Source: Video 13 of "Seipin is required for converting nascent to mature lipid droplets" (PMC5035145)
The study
The authors use cultured Drosophila and human cells, fed oleic acid to induce lipid droplets, to ask what seipin does in lipid droplet formation.

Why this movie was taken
To film seipin and a lipid droplet marker together in living Drosophila S2 cells. Seipin is tagged with GFP at the N-terminus at its own gene locus by CRISPR/Cas9 (green); seipin is not depleted. Red is cherry-LiveDrop, the membrane hairpin of the enzyme GPAT4 fused to mCherry, expressed by transfection; it labels ER membrane and collections of neutral lipid. Cells had oleic acid for 5 min before filming. Spinning disk confocal, deconvolved, about 2 s between frames. Single panel, apparently a small cropped region of a cell; 33 frames, so about 1 min. The white arrowhead was added by the authors to point out a place of interest. No clock or scale bar is visible in the first and last frames.

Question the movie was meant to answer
Where are the seipin and LiveDrop signals relative to each other over time, and do their position, movement or size change?

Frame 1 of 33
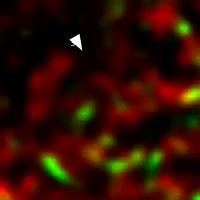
The S2 cell has just begun converting fed oleic acid into triglyceride, which ER enzymes make and release between the two leaflets of the ER membrane. Neutral lipid that collects there can bulge out toward the cytosol as a nascent droplet. Seipin is an ER membrane protein that assembles into ring-like oligomers, so each bright GFP focus probably holds one or more such complexes, at near-native abundance because the tag sits on its own gene. The LiveDrop hairpin diffuses through the ER and gathers where neutral lipid collects, so a compact LiveDrop spot would suggest a forming droplet. The experiment asks whether seipin complexes and such spots find each other and stay together.

At this moment the ER carries LiveDrop in blurred strands and patches, and seipin is concentrated in discrete foci rather than spread along them. Some foci overlap or abut LiveDrop-rich ER, while others have little LiveDrop with them; the elongated ones may be neighbouring complexes that are not resolved, or complexes that moved during exposure. LiveDrop patches could be thick or folded ER as easily as early lipid, and overlap in a single frame does not show attachment. The place the authors point to holds no distinct focus of either protein yet.

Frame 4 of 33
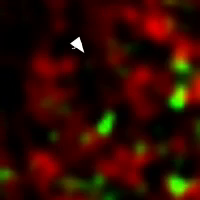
Most seipin complexes are moving freely within the ER and are not yet held by a lipid deposit. Over about 6 s their pattern is almost completely rearranged: a bright elongated focus appears in mid-field and is gone from that spot one frame later, and two foci come to lie along the ER at the edge nearest the strongest LiveDrop signal. The focus near the centre can perhaps be followed for three or four frames, shifting a little each time, but most jump too far in 2 s to be matched, and some may simply leave the focal plane.

The ER changes more gradually. The LiveDrop-rich strand beside the authors' mark bends and breaks into patches yet stays in place, so ER movement alone probably does not explain the seipin motion; diffusion along the membrane probably contributes. No seipin focus clearly travels with a compact LiveDrop spot, so contacts look transient. The marked place still lacks a distinct focus of either protein.

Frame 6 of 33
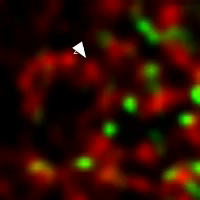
A small patch of LiveDrop has gathered at the authors' mark, faint one frame earlier and distinct now. It may be an early neutral lipid deposit drawing in the hairpin, but ER sliding into the focal plane would look the same, and the neighbouring strand is also reshaping into a curved, beaded arc. No clear seipin focus sits on the patch, so seipin has not visibly joined it; whether the patch persists will help separate lipid from passing ER.

Elsewhere most seipin complexes still roam. Two foci flanking a LiveDrop patch vanish within 2 s while LiveDrop remains there, which fits a brief encounter or seipin leaving focus. The central focus is different: it stays within about its own width over these three frames, beside a LiveDrop patch, as its trailing end disappears and it becomes round. Seipin may be briefly confined there, though one stable neighbour is not proof of binding.

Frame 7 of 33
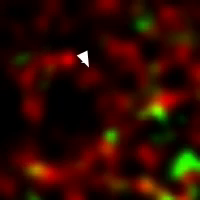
The LiveDrop patch at the authors' mark persists for a second frame but is fainter, broader and slightly displaced. It shows no steady gain in hairpin yet: a small lipid deposit shifting in focus or a moving piece of ER would both fit. No seipin focus has joined it.

Seipin mobility now differs clearly between complexes. Several foci near the centre and right have gone from their places within 2 s, while a bright one with a dim tail appears against a LiveDrop-rich strand. Toward the lower right, a large, intense seipin arc now caps LiveDrop-rich ER where two separate foci lay before. Several complexes have probably crowded together there, below the resolution limit, or entered focus together; one frame cannot show that they have merged.

By contrast, the central focus moves only about half its width and still touches LiveDrop, and a dimmer focus at lower left stays overlapped with its LiveDrop patch. These two may be confined, though slow ER could carry both signals.

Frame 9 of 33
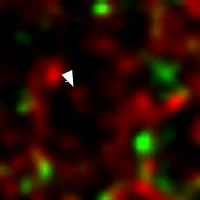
The marked LiveDrop patch is probably one structure riding on moving ER: it shifts together with the end of the neighbouring strand, by about the same amount, and the authors' arrowhead follows it, so the mark tracks an object rather than a fixed place. The patch stays small and faint, dimmer than when first distinct, so the hairpin is not accumulating there yet, and no seipin focus has joined it.

Most seipin remains mobile. The large lower-right arc is gone within 2 s, favouring temporary crowding or passage through focus over a lasting merger, and an intense round focus then appears against nearby ER. The central focus dims over LiveDrop and then disappears, so its confinement, which I suggested earlier, was brief at best. Seipin at lower left stays close by in all three frames even as the LiveDrop strand there fades.

Toward the right, a compact, bright LiveDrop patch persists while seipin signal shifts from one end to the other, suggesting successive contacts rather than stable attachment.

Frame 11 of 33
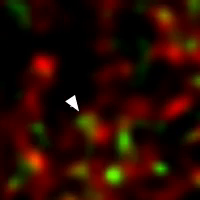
The structure the authors follow now shows stronger LiveDrop with seipin against it, the first visible contact between the two here. LiveDrop more than doubles within one frame while a dim seipin signal appears at its edge and a separate focus lies just beyond. One frame later, a clearer seipin focus, which the authors' mark points at directly, abuts and partly overlaps a compact LiveDrop spot. Either nearby complex could be the source, or seipin could have entered focus. This fits a seipin complex meeting a small lipid deposit, but one or two frames do not show capture, and a gain this abrupt is more easily explained by the spot entering focus than by new lipid.

The spot shifts by roughly its own width per frame while the neighbouring strand's end moves the other way, so the two no longer ride together. With steps this large, only the authors' mark identifies it as the faint patch seen before.

Elsewhere, intense seipin foci still appear and vanish between frames. The compact LiveDrop patch toward the right persists with little seipin on it, so such a patch need not keep visible seipin. At upper right, seipin and LiveDrop stay overlapped over the last two frames, perhaps a more confined pair.

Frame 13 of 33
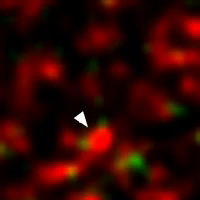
The marked LiveDrop spot jumps to the strongest compact accumulation nearby, but too abruptly to be read simply as growth. Its LiveDrop nearly doubles within one 2 s step and then rises only slightly, the extra breadth in the last frame coming partly from an attached strand. Triglyceride collecting in the ER could draw in hairpin, but a deposit coming into focus would brighten just as fast, and LiveDrop-rich ER also brightens elsewhere. The spot now reaches the top of the display range, so further gain would show only as a larger outline. The LiveDrop strand running to the neighbouring ER is consistent with a continuous membrane path, though overlap cannot be excluded.

Seipin remains at the spot's edge throughout, first as one focus overlapping it, finally as two dimmer foci on different sides. Seipin dims across the whole field in that last frame, so the dimming here need not mean loss of seipin. One complex may have moved around the deposit while another arrived, or complexes may be exchanging. The contact is lasting longer, but stable capture is not shown.

Elsewhere, an intense seipin focus near the upper-right ER appears and vanishes within single frames, and the overlapping pair I suggested was confined there does not persist as a recognisable pair.

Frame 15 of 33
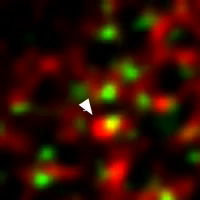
One seipin complex now stays with the marked LiveDrop spot instead of passing by, the best candidate so far for capture at a forming droplet. The seipin focus at its upper edge brightens, then changes place by only a fraction of its width while the spot drifts toward it, so their overlap deepens. A physical link could produce this, perhaps seipin sitting where the deposit joins the ER, but neither that junction nor binding is resolved. The second focus, on the other side, fades and remains apart.

The deposit stays compact but does not grow further, and the LiveDrop strand reaching toward neighbouring ER thins and disappears. The membrane connection may have left focus, so this does not show the droplet detaching.

Seipin brightens across the field in both frames, recovering from its general dimming just before, probably because more complexes are in focus. The brighter signal here therefore need not mean added seipin. Two intense foci to the right vanish meanwhile, so seipin elsewhere remains mobile.

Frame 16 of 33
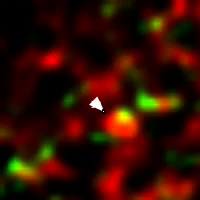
The marked lipid deposit and its seipin complex now travel together, which strengthens the case for a physical link. In about 2 s the LiveDrop spot shifts by roughly half its width, and the seipin focus moves the same general way, staying at its margin while swinging from the side toward the top. A complex held at the junction between ER and droplet could do this as the deposit turns or the ER bends, though rapid replacement by another complex is not excluded.

The LiveDrop spot is also rounder and somewhat larger, consistent with more triglyceride filling a nascent droplet, but a focal shift could contribute. Faint LiveDrop now extends from it toward the ER below, so a membrane connection remains possible.

The two bright seipin foci just above are lost from their places, while the one on the deposit stays bright. To the right, seipin again flanks the compact LiveDrop patch at both ends, perhaps a second site of repeated contact.

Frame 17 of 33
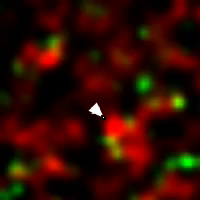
The marked deposit still has seipin at its margin, but the contact looks less fixed than it did 2 s ago. The bright focus on top of the LiveDrop spot is gone, leaving a dimmer one on the side facing the ER strand, while an elongated seipin signal now touches the lower edge, where only a separate dim focus lay before. The original complex may have swung around the deposit and partly left focus as another moved in, or complexes may have exchanged; at this interval the two cannot be told apart.

The LiveDrop spot is smaller again, so the enlargement I linked to triglyceride filling was at least partly focal or overlapping ER. LiveDrop-rich membrane now runs beside the spot and up to the compact patch on the right, suggesting that both sites lie on continuous ER along which hairpin and seipin could travel.

At that patch, the strong seipin focus on the near end gives way to a dim one, with a round focus now just above, while the far end brightens, so contacts there still change quickly.

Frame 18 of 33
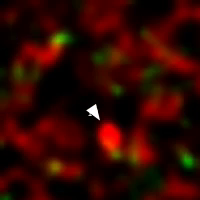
The marked deposit now stands out as a compact oval body with seipin at the end facing down toward nearby ER, as expected if a complex sits where a nascent droplet joins the ER. The LiveDrop spot moves about half its width toward the elongated seipin signal that touched it 2 s ago. The far end of that signal hardly moves, while its near end now overlaps the deposit as a weak mixed signal. The deposit thus seems to have moved onto seipin rather than carrying it along, and the dimmer focus on its other side is gone. Contact persists, but its position and perhaps the complex involved have changed.

A dark gap replaces much of the LiveDrop-rich membrane beside the deposit, so that link was transient or left focus; it does not show detachment. LiveDrop is intense here, but the oval shape could reflect motion as well as growth.

At the patch to the right, seipin fades at both ends while LiveDrop remains, so contact there is again short-lived.

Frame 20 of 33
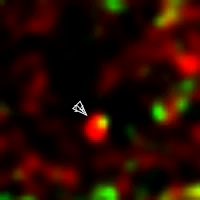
The marked lipid deposit briefly loses nearly all visible seipin, then gains a clear focus on a different side, so contact here is still being exchanged or passing through focus. In the middle frame the seipin at its lower end is gone and only a faint trace lies at the opposite edge. About 2 s later a compact focus sits within the upper margin on yet another side, overlapping LiveDrop more fully than most earlier contacts. A complex could have rotated out of view and back, or a new one arrived, so the lower end cannot be taken as a fixed ER junction, as I suggested.

The deposit itself persists as a bright body of similar size, now rounder after its tilted oval shape, as a small droplet should be. Its LiveDrop stays strong while the nearby ER strand fades. No ER link is visible, but that does not show detachment.

Elsewhere, intense seipin foci still appear and vanish, and seipin again flanks the patch to the right.

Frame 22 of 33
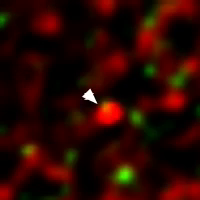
Seipin remains at the marked lipid deposit for three consecutive frames, so contact has resumed, but it is still unclear whether one complex is being held. The focus that returned 2 s earlier first stays overlapped with the deposit's margin while a dimmer focus appears between the deposit and the tip of a LiveDrop-labelled ER strand. The deposit then moves about half its width, partly toward that dimmer focus, and only a weaker seipin signal remains, on the opposite shoulder, with a separate focus lying just off the other side. The original complex may have swung around the margin and partly left focus, or the deposit may have met the second complex as the first let go.

The deposit stays bright, compact and rounded, without clear growth. The surrounding ER shifts only slightly during this step, so the deposit is moving relative to the network and not simply being carried by it. Faint LiveDrop trails from it toward ER on the far side, so continuity with the ER remains possible.

The patch to the right also becomes rounder and brighter as seipin leaves its near end, while seipin persists on the side above, perhaps a second forming droplet.

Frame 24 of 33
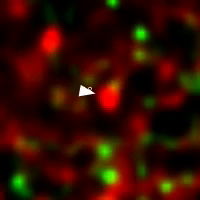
Seipin is now following the marked lipid deposit again, renewing the case for a physical link. Seipin signal has stayed at its margin for five consecutive frames: after switching from one shoulder to the other in a single 2 s step, it returns over the top to the first shoulder in the next two. When the deposit shifts about half its width in the last 2 s, the seipin focus moves the same way and stays on that upper side. One complex sliding around or turning with the deposit could produce this, perhaps held where it joins the ER, though the sudden switch leaves room for replacement. The separate focus that lay nearby disappears without visibly joining.

The LiveDrop body looks rounder and fuller, then narrower, so sustained growth is not evident. Seipin's contact with it appears longer-lived than most encounters elsewhere.

The patch to the right flattens and dims, weakening my suggestion that it was a second forming droplet. At upper left, another LiveDrop spot brightens abruptly with weak seipin at its lower edge; this could be lipid accumulation or simply a spot entering focus.

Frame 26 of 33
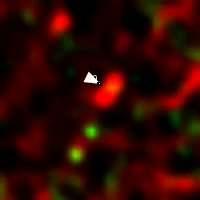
Seipin remains with the marked lipid deposit, now for seven consecutive frames, and sits within the LiveDrop signal rather than at its outer edge. As the deposit becomes elongated and two-lobed, the seipin from its upper shoulder overlaps the region where the lobes meet. Both shape and position hold for two frames, so motion blur is an unlikely cause. The new lobe could be LiveDrop-rich ER with seipin at its junction with the droplet, or a second deposit beside the first; neither a neck nor fusion is resolved. The longer outline therefore need not mean growth. Seipin dims in the last frame, perhaps by shifting focus, but does not leave.

The LiveDrop spot at upper left persists while moving about its own width, so it is more than a momentary flash, although its seipin contacts stay weak and change sides. Below the marked deposit, two seipin foci hold their places for 2 s and brighten while a strong neighbour vanishes, so some complexes away from compact deposits also pause briefly.

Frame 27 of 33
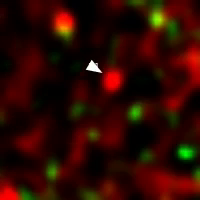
The marked lipid deposit loses its visible seipin after seven consecutive frames of contact, so the association lasted longer than most here but was not continuously detectable. The overlapping seipin signal is gone, and only a faint streak reaches the deposit's top from above. The complex may have let go, or it may sit above or below the focal plane, as may have happened when seipin vanished here before and returned within 2 s.

The deposit is a single compact, nearly round body again. It lies almost where the upper lobe was, while the lower lobe has disappeared, so that lobe was probably passing ER or a neighbouring deposit that moved away or out of focus. The earlier elongation therefore was not lasting growth.

At the upper-left LiveDrop spot, which has hardly moved, seipin now clearly overlaps the lower edge, its strongest contact so far. Of the two paused complexes below the marked deposit, one dims near its place and the other is gone, so that pause was brief.

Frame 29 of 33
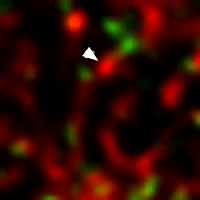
Seipin returns to the marked lipid deposit within 2 s, so its last disappearance was a short gap, through loss of focus or brief release. As the focus reappears over the deposit's upper shoulder, LiveDrop dims sharply, then largely recovers one frame later. That is too fast to be loss and regrowth of lipid; the deposit probably shifted in depth, which could also have hidden its seipin.

In the last frame the main seipin focus lies beyond the deposit's edge, joined to it by a narrow band of LiveDrop with weak seipin. This could be an ER connection with seipin at or near its far end, but a neck is not resolved, and the complex may be leaving. A second focus approaches from the opposite side, at the tip of an ER strand.

The upper-left LiveDrop spot keeps seipin for a third frame while drifting: the signal moves from its lower edge into its body, then weakens, perhaps a second confined pair. The compact patch to the right persists without clear seipin.

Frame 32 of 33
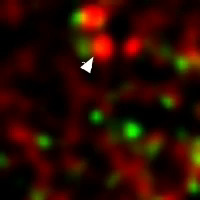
The two compact lipid deposits are drawing together. The gap between their centres shrinks by about two-fifths in 6 s, to little more than one deposit width, while the ER around the marked one shifts much less and not consistently. Transport along the cytoskeleton could do this, as could sliding along ER tubules; the movie reports neither.

Growth is not clear at either. The marked deposit widens and brightens for two frames and then levels off near the size it had before its recent dimming, as expected of a body returning to focus. The upper-left deposit first shrinks slightly and then almost doubles its outline within 2 s, too fast for new lipid alone; focus or overlapping ER probably contributes.

Seipin contact is again interrupted at the marked deposit: both flanking foci vanish, a dim signal returns on the side away from the earlier main focus, then strengthens and stays beside the deposit as it moves about half its width. This favours renewed contact, by the same or another complex. At the upper-left deposit, weak flanking signals give way to one bright focus overlapping its edge.

A third compact LiveDrop spot sharpens nearby; a dim seipin focus touches it in one frame and is gone in the next. The patch to the right loses most LiveDrop as seipin appears there, so it was probably not a stable droplet.

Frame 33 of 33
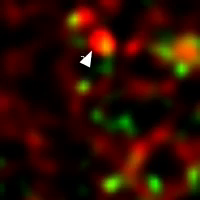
The marked lipid deposit ends the movie still in contact with seipin, but on another side: the focus beside it fades and separates as the deposit shifts by about a quarter of its width, while seipin overlaps the opposite lower margin, with a dim extension toward the ER. A complex may have swung around or been replaced by another. The deposit is broader and oval, partly perhaps through motion.

At the upper-left deposit, one bright seipin focus stays at the same edge as that edge shifts slightly. Its LiveDrop body shrinks back to about its earlier size, so the sudden enlargement 2 s before was not lasting growth. The third compact spot also dims, now without visible seipin.

At far right, LiveDrop brightens abruptly amid several seipin foci, too fast to attribute to new lipid alone.

Over the minute, most seipin kept roaming. The marked deposit, once compact, had a seipin focus at its margin in about 15 of 22 frames, roughly twice as often as LiveDrop-rich ER elsewhere in the same frames, so chance overlap is an unlikely explanation. The upper-left deposit had one in only about 4 of 10 frames, no more than expected by chance. This fits mobile complexes becoming confined at a forming droplet, but does not prove permanent capture.

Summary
Fed oleic acid is made into triglyceride within the ER membrane, where it can collect as lenses that bulge into droplets. LiveDrop gathers at such deposits, while seipin complexes move through the ER. At first (0-16 s) most seipin foci jumped or vanished between frames, and contacts with LiveDrop were brief. A faint LiveDrop patch appeared at the authors' mark at about 10 s. By 20 s it was compact with seipin against it, and at 22 s its LiveDrop nearly doubled in one step. After that it fluctuated around the same size to the end, without a net gain. Seipin shifted around it, sometimes moving with it (about 30 s), with a near-complete gap at about 36 s. Contact lasted from about 38 to 50 s, lapsed at 52 s, and was interrupted again at about 58 s. Seipin was beside the deposit at the end (64 s). From about 34 s the deposit travelled roughly four of its own widths in one general direction, while the ER around it shifted little overall. A second deposit, at upper left, had seipin against it in some frames after about 50 s. Seipin elsewhere stayed mobile.

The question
Partly. Seipin forms discrete foci that mostly move independently of LiveDrop. At the marked deposit, seipin arrives after the first faint patch (frame 6), makes contact by frame 11, follows its movement in frames 15-16, and stays visible through frames 20-26. From frame 12 on, a seipin focus lies at its margin in about 15 of 22 frames, roughly twice as often as at LiveDrop-rich ER elsewhere in the same frames, so the association is unlikely to be chance. At the upper-left deposit, contact (about 4 of 10 frames) is no more frequent than expected by chance. LiveDrop at the mark rises in frames 10-12, too abruptly to separate lipid gain from the spot entering focus, and its outline shows no sustained growth afterwards; the signal is at the top of the display range by then, so only size can be judged. Seipin foci show no consistent change in size. The movie supports mobile seipin meeting and lingering at a probable forming droplet. It does not show that one complex stays bound: frames 17-19, 27 and 30-33 show side changes or gaps. Nor does it show that seipin causes growth.

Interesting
Seipin changes sides at the marked deposit (frames 16-24, 33). Complexes may exchange, or one may swing around as the deposit turns. In human cells there is typically one seipin contact per droplet, with direct membrane continuity (PMC9935593), which would favour turning, but this movie cannot tell. I am confident of the changes, not of the cause. Faster volumetric imaging with sparsely photoactivated seipin would follow single complexes, and bleaching the bound focus would test exchange.

Some compact LiveDrop spots show little seipin, such as the patch toward the right (frame 11) and a third spot late on, touched only by a dim focus in frame 31. They could be ER folds, or deposits not yet joined by seipin. Confidence is low, because seipin may be out of focus. Adding a neutral lipid dye and an ER luminal marker, in volumes, would separate these.

The two main deposits are well apart in frame 26 but neighbours in frame 33. The marked one moves far more than the ER around it, so bulk ER movement does not explain its travel; transport along microtubules, sliding along ER tubules or chance remain. The approach is clear, the mechanism unknown. Longer tracking with an ER marker, with and without microtubule disruption, would test this.

